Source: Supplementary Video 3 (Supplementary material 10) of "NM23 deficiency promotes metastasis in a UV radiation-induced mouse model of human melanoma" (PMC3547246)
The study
The authors cross mice lacking one copy of the nm23-m1 and nm23-m2 genes with mice overexpressing hepatocyte growth factor (HGF+), induce melanomas with UV, and compare the tumours and the cell lines made from them.

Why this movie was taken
It is one of six scratch-wound movies, apparently one per cell line: three lines from HGF+ back-skin melanomas (A-T1, A-T2, A-T3) and three from HGF+ × [m1m2]+/− melanomas (B-T2, B-T5, B-T6). The file is not labelled; by file order it is probably A-T3 (HGF+, normal nm23), but this is unsure. A confluent layer was kept 24 h without serum, scratched with a 200 µl pipette tip and washed. Single greyscale transmitted-light view, no fluorescent marker. Images every 30 min over 24 h (48 frames); no clock or scale bar.

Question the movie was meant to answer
How do the cells of this line move after a scratch, individually or together, and how far does the gap change over a day?

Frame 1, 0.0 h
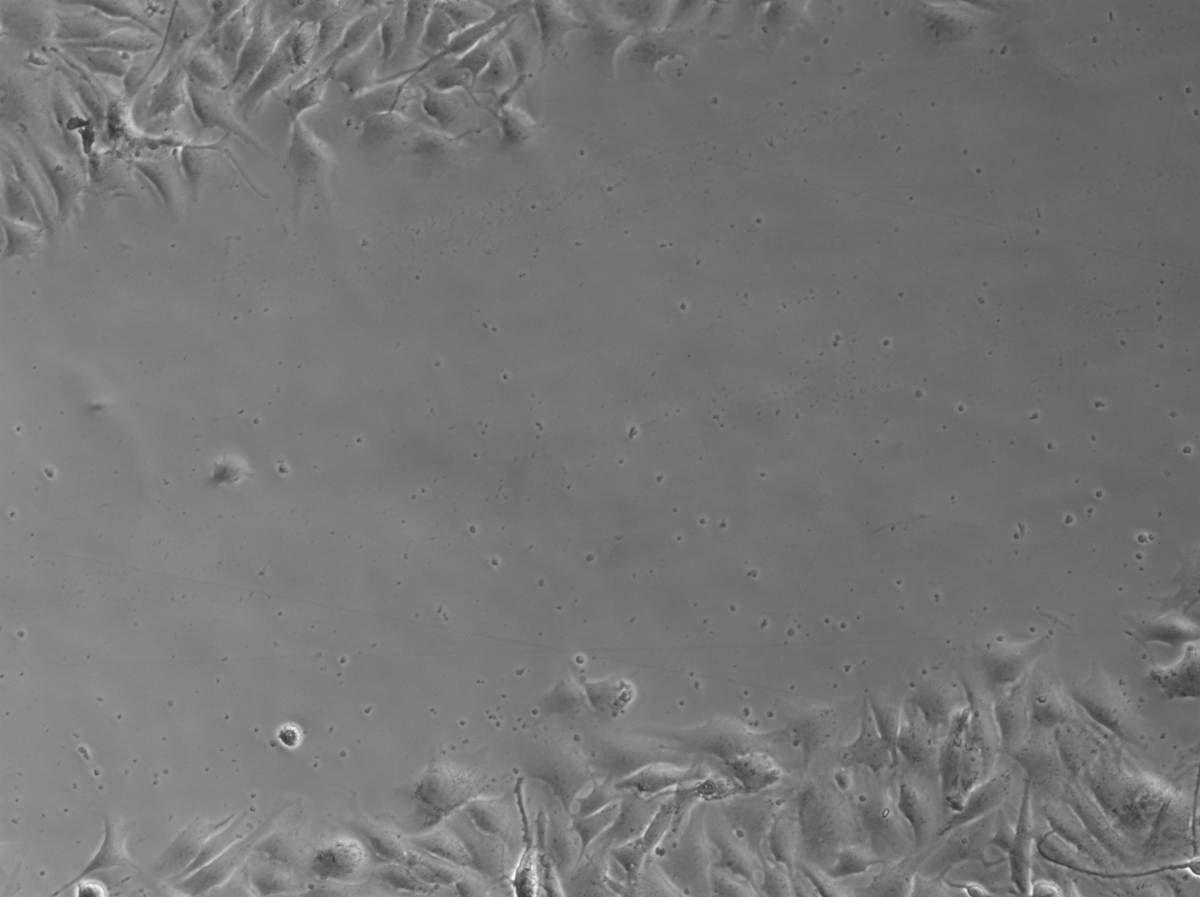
These are mouse melanoma cells from a UV-induced tumour, grown to confluence and then cut by a scratch into two sheets facing bare substrate. In melanoma cells generally, losing neighbours on one side frees that side to polarise: Rac-driven actin assembly pushes out a lamellipodium, new adhesions grip the substrate, and actomyosin pulls the rear along. The HGF transgene probably adds drive through the Met receptor, which in other cells promotes motility and loosens cell-cell contacts. NM23 proteins are nucleoside diphosphate kinases known to restrain metastasis, so the six lines test how nm23 dosage alters migration; this one probably has normal nm23, but the file is unlabelled. Serum starvation should limit division, making movement the likelier source of early gap closure.

At this moment the gap is wide and almost cell-free, with only isolated cells or remnants left inside it. Both sheets consist of spindle-shaped to polygonal cells, packed and locally aligned but overlapping, without a smooth epithelial-type border. The margins are ragged, and some edge cells already extend thin, flat processes into the gap, so spreading may have begun, although one frame cannot show movement. Dark granules in some cells could be pigment or vesicles. A few rounded, bright cells are loosely attached, perhaps damaged by the scratch or dividing.

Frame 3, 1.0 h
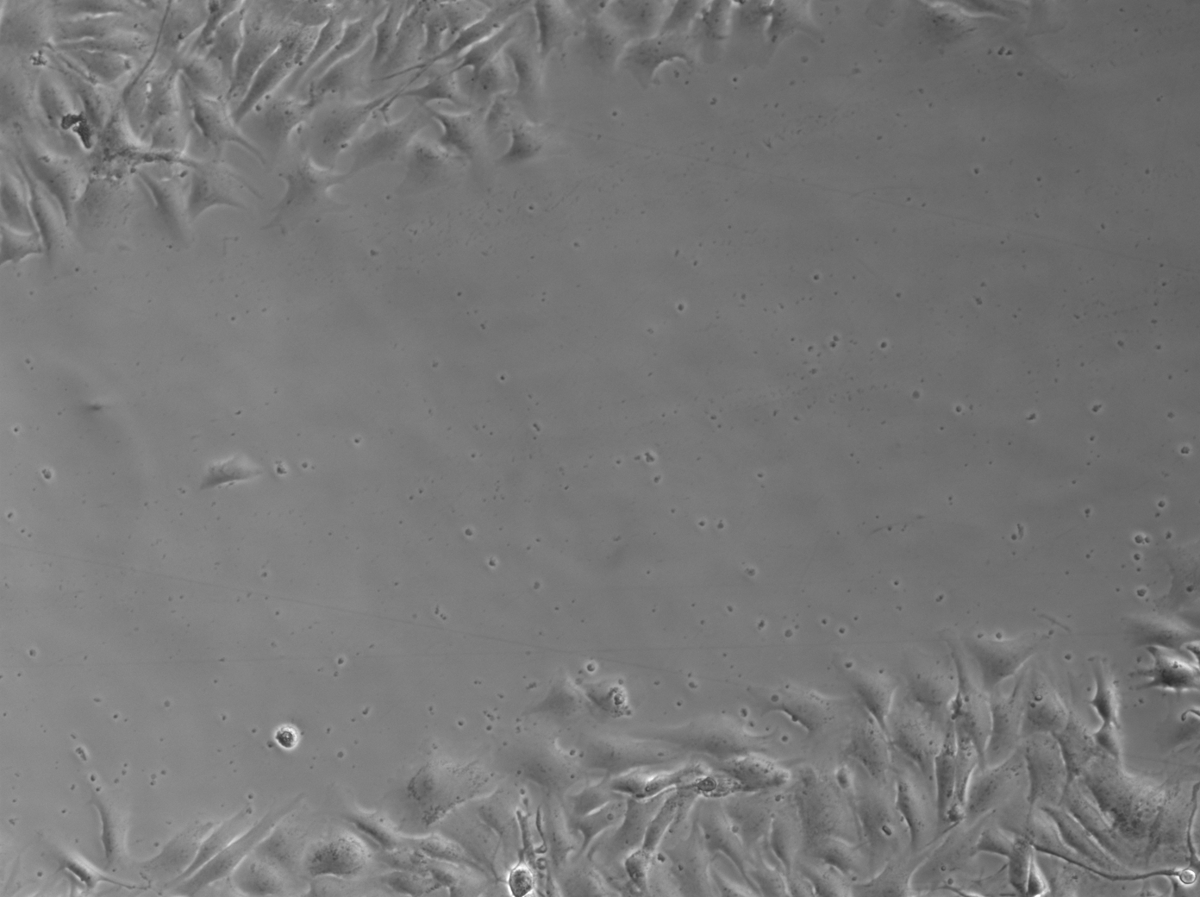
Cells at the wound edge are dividing as well as spreading. At the margin of the lower sheet, a flat, elongated cell rounds up by 0.5 h, and by 1.0 h two small bodies joined by a narrow waist lie in its place, probably daughters finishing cytokinesis. A neighbour farther along the margin also rounds up and then flattens with spiky processes, perhaps another division, though its partner is not clearly resolved. Mitotic cells generally loosen their adhesions and stiffen their actomyosin cortex, then respread as the daughters regrip the substrate. I expected starvation to limit division; evidently some cells still cycle, so proliferation could add to closure.

Spreading has started too. Upper-edge cells fan out and extend short processes into the gap, the isolated cell within it flattens into a polarised shape, and the gap is already about 6% narrower while most edge-cell bodies stay where they were. This fits cells building protrusions and adhesions individually before their bodies move.

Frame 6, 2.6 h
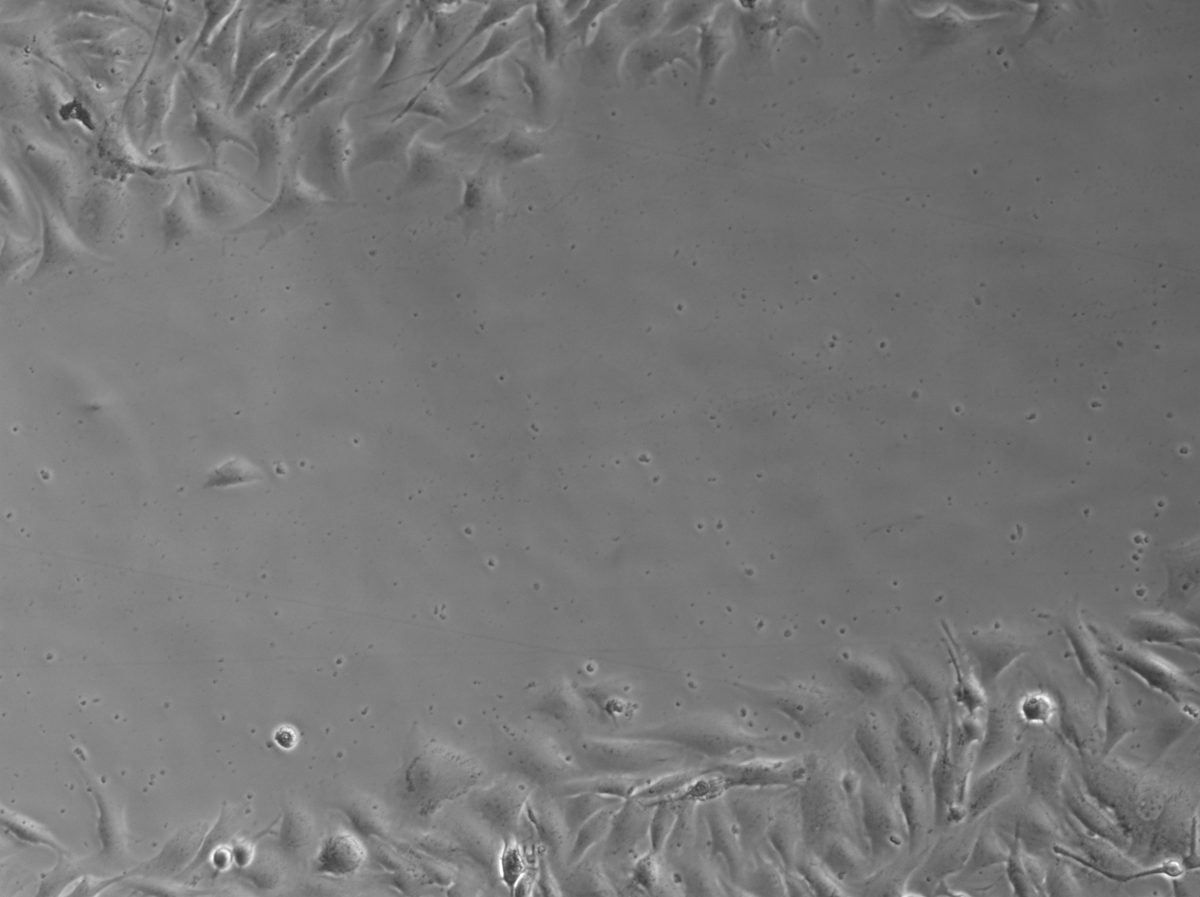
Both edges are spreading into the gap, which is now about a tenth narrower than at the scratch, and a few edge cells are starting to crawl out individually. At the upper margin, one cell turns toward the open substrate by 2.0 h and leads its neighbours by 2.6 h; others there stretch flat lamellae or narrow processes but keep their bodies in place. This uneven start suggests that cells polarise independently, with actin protrusion and new adhesions coming before rear retraction. The lone cell in the gap reshapes its edge yet barely moves, so free space alone does not ensure persistent migration.

Division continues. In the lower sheet, a spindle-shaped cell draws in by 2.0 h and is replaced by two rounded bodies by 2.6 h, most likely daughters. Near the front of the same sheet, another cell is round at 2.0 h and has become two compact bodies in line by 2.6 h, probably a second division. A further edge cell is rounded at 2.6 h, perhaps in mitosis, although no partner is visible. The compact cells seen earlier farther along this margin, including the likely daughter pair, have respread into long spindles, which strengthens the division reading and shows that they recover adhesion within about 1.5 h.

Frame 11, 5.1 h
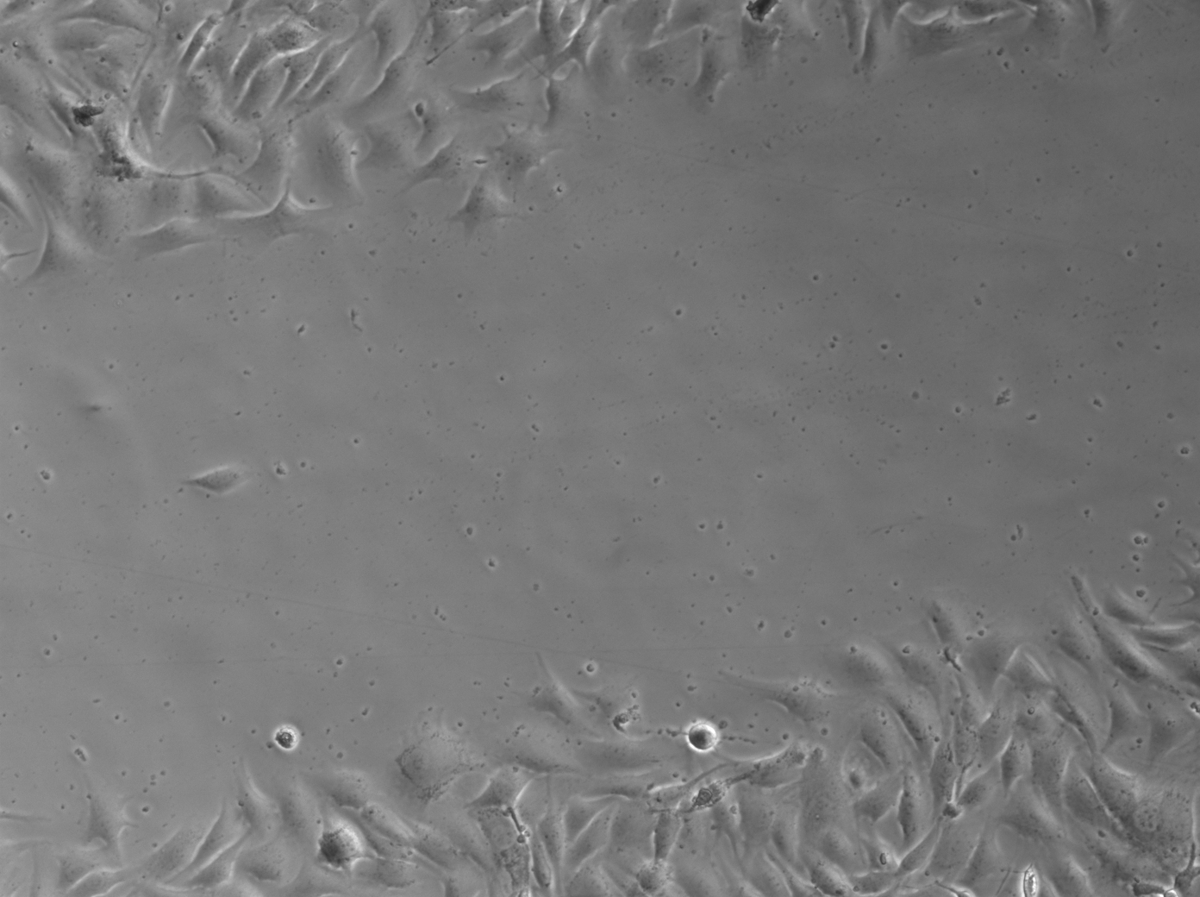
Division is now frequent in the lower sheet, and both fronts keep advancing alongside it. The rounded lower-sheet cell that I called only possibly mitotic becomes two compact bodies by 3.1 h, and these flatten among their neighbours by about 4.1 h, which supports division. Three more cells, one farther along that margin and two deeper in, are round at 3.1 h, paired at 3.6 h and elongating or flattening by 4.1 h. The pair present at 2.6 h has also respread. Such quick turnover suggests that adhesion sites and actin cortex are rebuilt within an hour. Another edge cell is newly rounded at 5.1 h, its fate unknown. Many of these cells probably passed the G1 checkpoint despite starvation, perhaps helped by HGF-Met signalling.

Edge cells remain individualistic: some lower-margin spindles push pointed processes into the gap, whereas an upper-margin cell stretches sideways along the border. The lone cell narrows into a spindle and shifts only slightly. The gap is now about 14% narrower than at the scratch. Spreading and crawling therefore already give net closure, and the new cells may add to it, although the gap stays wide.

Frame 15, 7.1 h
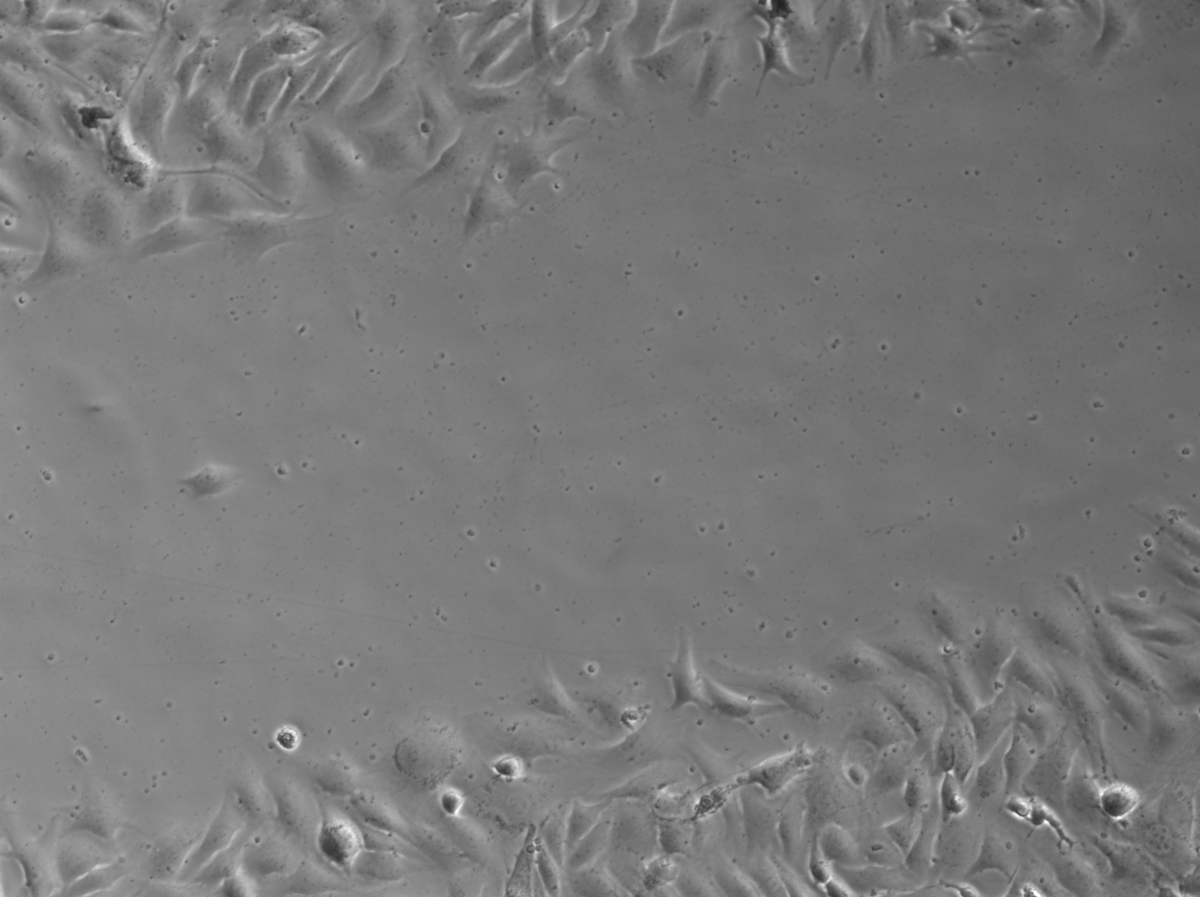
Division is the most conspicuous thing these cells do now, while both fronts creep on. The rounded lower-margin cell whose fate was open at 5.1 h splits into two by 5.6 h, and its daughters are flattening by 6.1 h. By 7.1 h one points a narrow process into the gap, so a new daughter can regrip and polarise toward free substrate within about 1.5 h. A nearby cell rounds by 6.1 h and separates into two bodies by 6.6 h. At the upper margin, two cells rounded at 6.1 h have become spiky, spreading cells by 7.1 h, probably after dividing. Other cells round or pair deeper in the lower sheet, so cycling does not depend on having a free edge. Starvation was either incomplete or no longer restraining these cells, possibly through HGF-Met signalling or other oncogenic drive.

The fronts inch forward, closing about another 3% of the starting gap in two hours, slower than over the first five. The lone cell shortens and broadens almost in place. Many edge cells remodel their protrusions without sustained travel, which probably keeps this advance slow.

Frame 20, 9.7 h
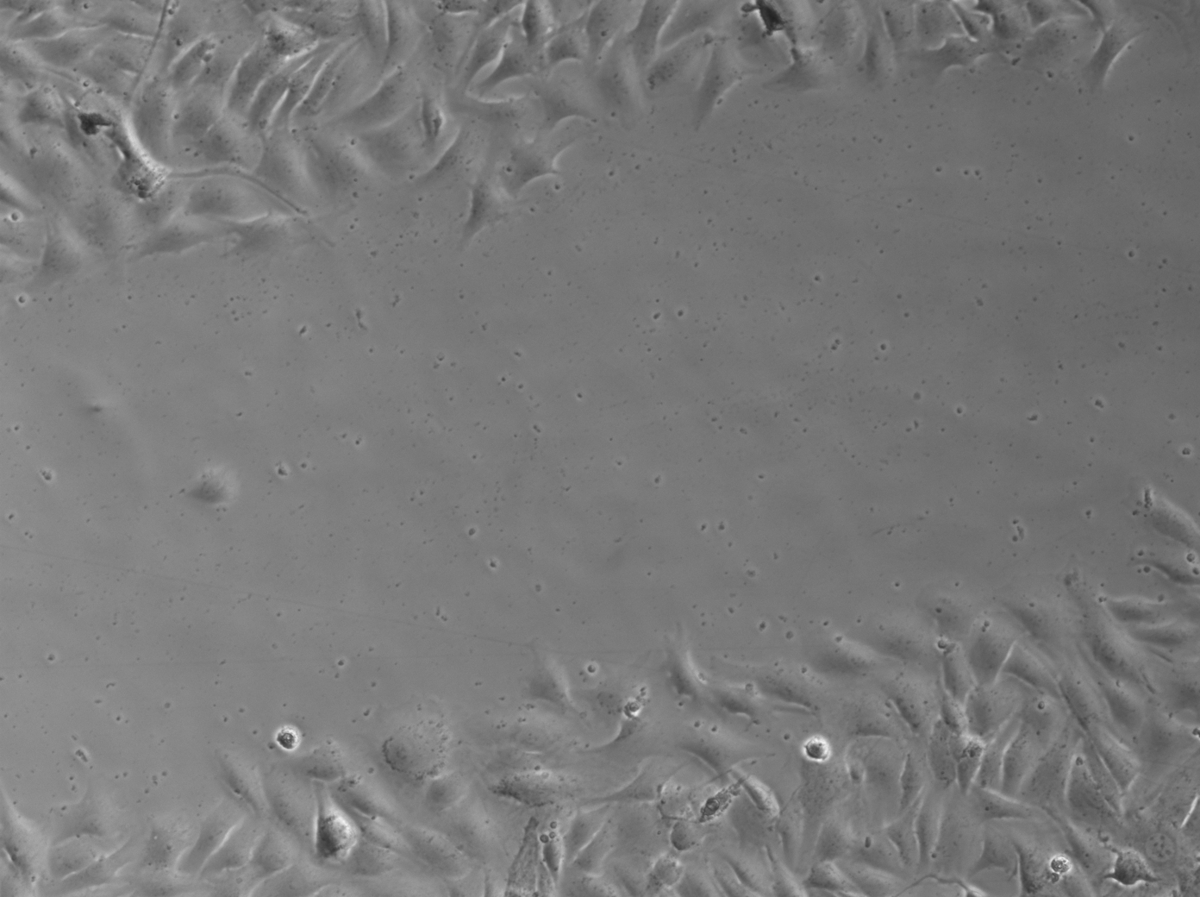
Daughter cells mostly regain adhesion over this interval, but their recovery is uneven and adds little directed migration. In the lower sheet, the paired bodies and rounded cells present at 7.1 h flatten by about 8.2 h. Deeper in, two rounded bodies appear at 7.7 h, probably sisters. One spreads into a spindle, but the other rounds again and is still a bright sphere at 9.7 h. It may have failed to hold its new adhesions or be dying; a second mitosis so soon is unlikely. A neighbour rounds at 7.7 h, flattens, then looks blebbed at 9.2 h and flatter at 9.7 h. Cortical instability, division or damage could each explain this.

At the upper margin, the spiky cells have spread and a few others stretch into the gap, while one lower-sheet cell edges forward at the far end. The lone cell swaps its points for a broad, rounded outline without travelling, probably because its protrusions are no longer polarised. The gap barely narrows.

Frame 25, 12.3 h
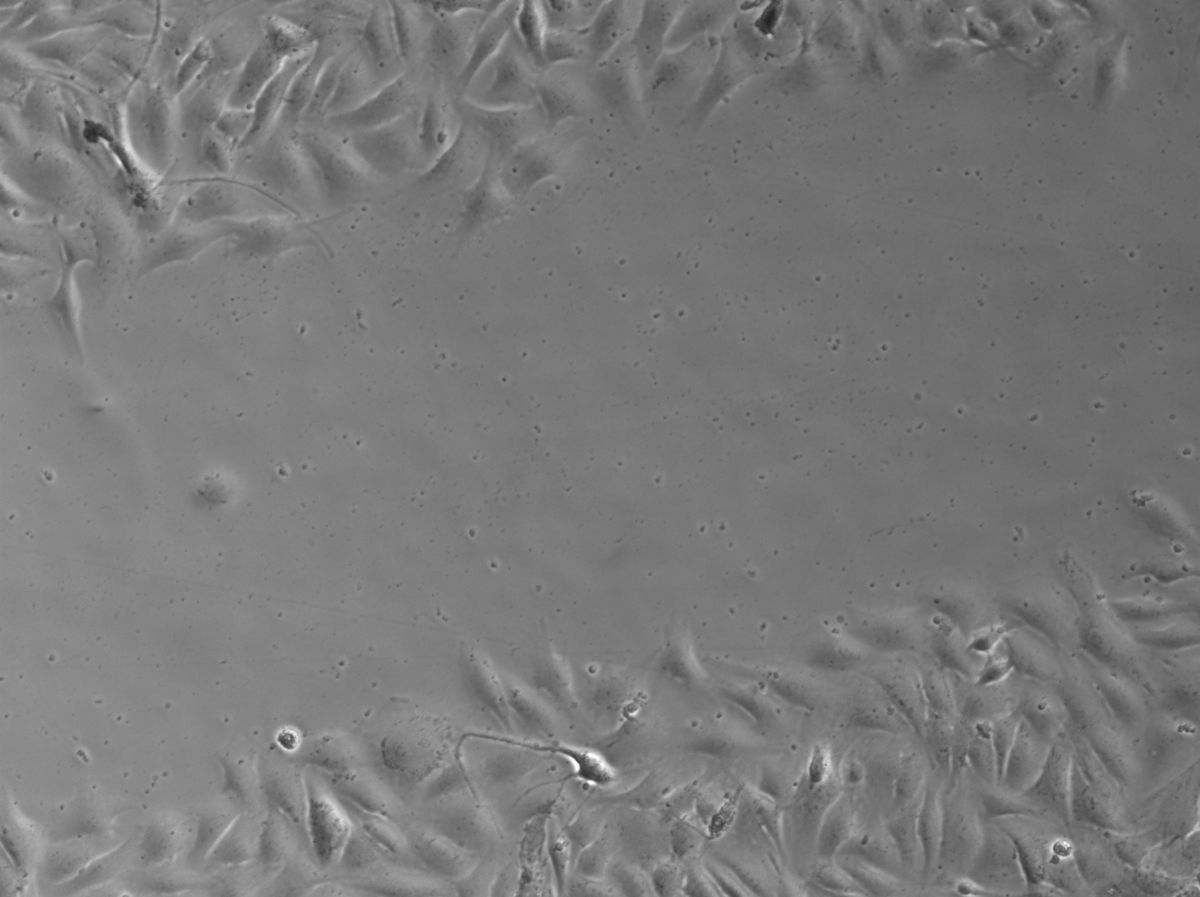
Mitosis keeps supplying the wound margins with cells, and some daughters now repolarise toward the gap. At the upper margin, a cell that is round at 10.7 h splits in two by 11.2 h; by 11.7 h one product is a long spindle projecting into open substrate. In the lower sheet, a blebbing pair at 10.2 h, probably late in cytokinesis, flattens into two gap-facing spindles by 11.2 h. Another cell rounds by 11.7 h and is paired at 12.3 h.

Beside the first lower-sheet pair, a broad, flat cell contracts from 10.7 h into a compact body with a long, thin tail and fine retraction fibres. Its actomyosin is probably pulling the body in faster than the distant adhesions release; this is contraction within the sheet, not closure.

The persistent sphere elongates from 11.2 h, apparently regaining some attachment, which weakens my suggestion that it was dying. The lone cell stays put, and the gap narrows only locally, where single cells extend into it.

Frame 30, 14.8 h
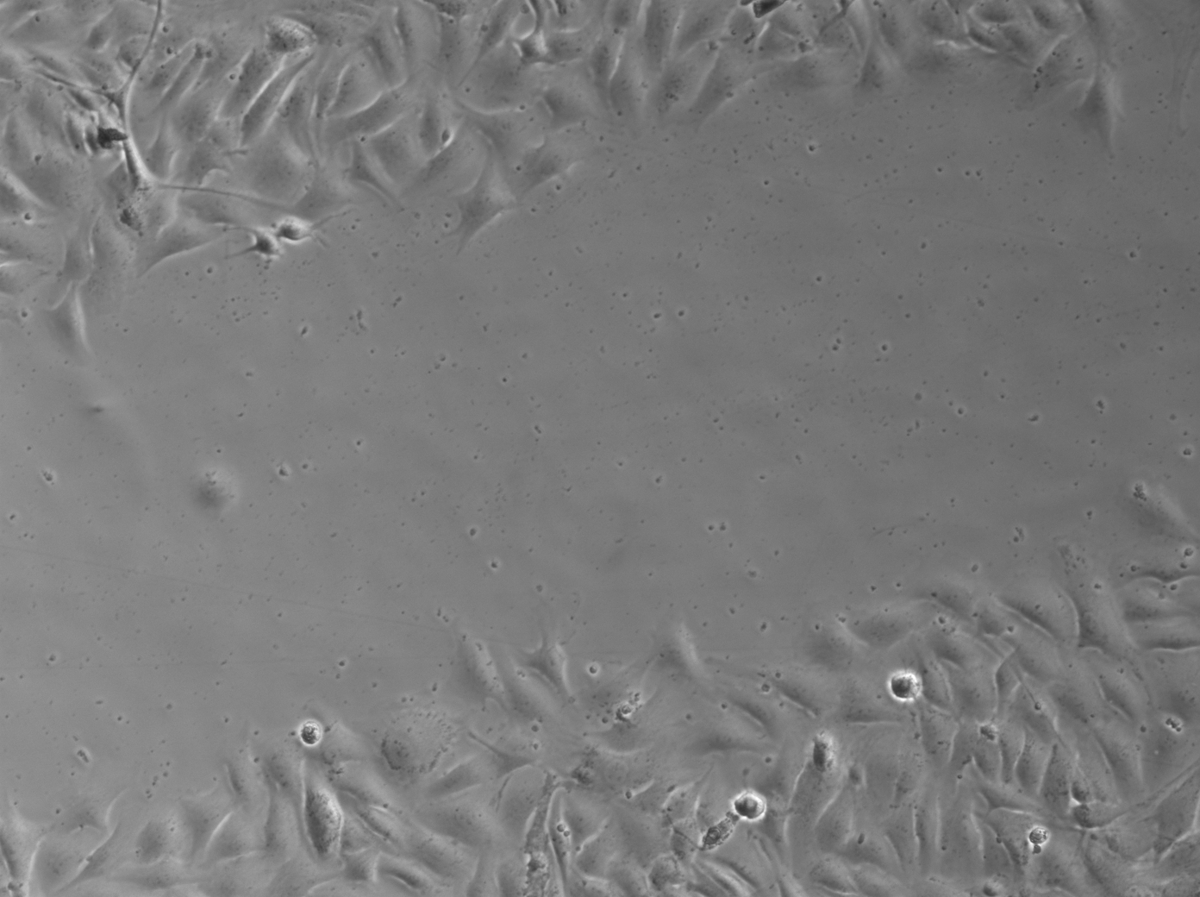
The upper sheet now shows a burst of divisions, and both fronts creep forward with few cells breaking out. One cell just behind the margin is round at 13.3 h, spiky by 13.8 h and spread by 14.3 h, probably after dividing. A front cell lying along the border rounds by 14.3 h, leaving thin retraction fibres, and becomes two small bodies by 14.8 h. The daughters sit close to the mother's old long axis, parallel to the wound. Retraction fibres can orient the spindle in other cells (PMC4169662), so this division may extend the edge sideways more than into the gap.

In the lower sheet, another rounded cell is paired by 13.8 h and flattens by 14.3 h; two more are round at 14.8 h, probably in mitosis. The contracted cell flattens from 13.3 h, leaving its long tail as a thin strand that breaks up by 14.8 h, so that contraction was reversible, not lethal.

At the far end of the upper margin, one cell stretches and points a process into the gap, a clear individual advance. The lower front has reached the small, bright, round body that sat alone in the gap from the start. Between 13.8 and 14.3 h this body jumps sideways, probably pulled or pushed by the edge cells now touching it, so even a front with few breakaway cells is gaining ground.

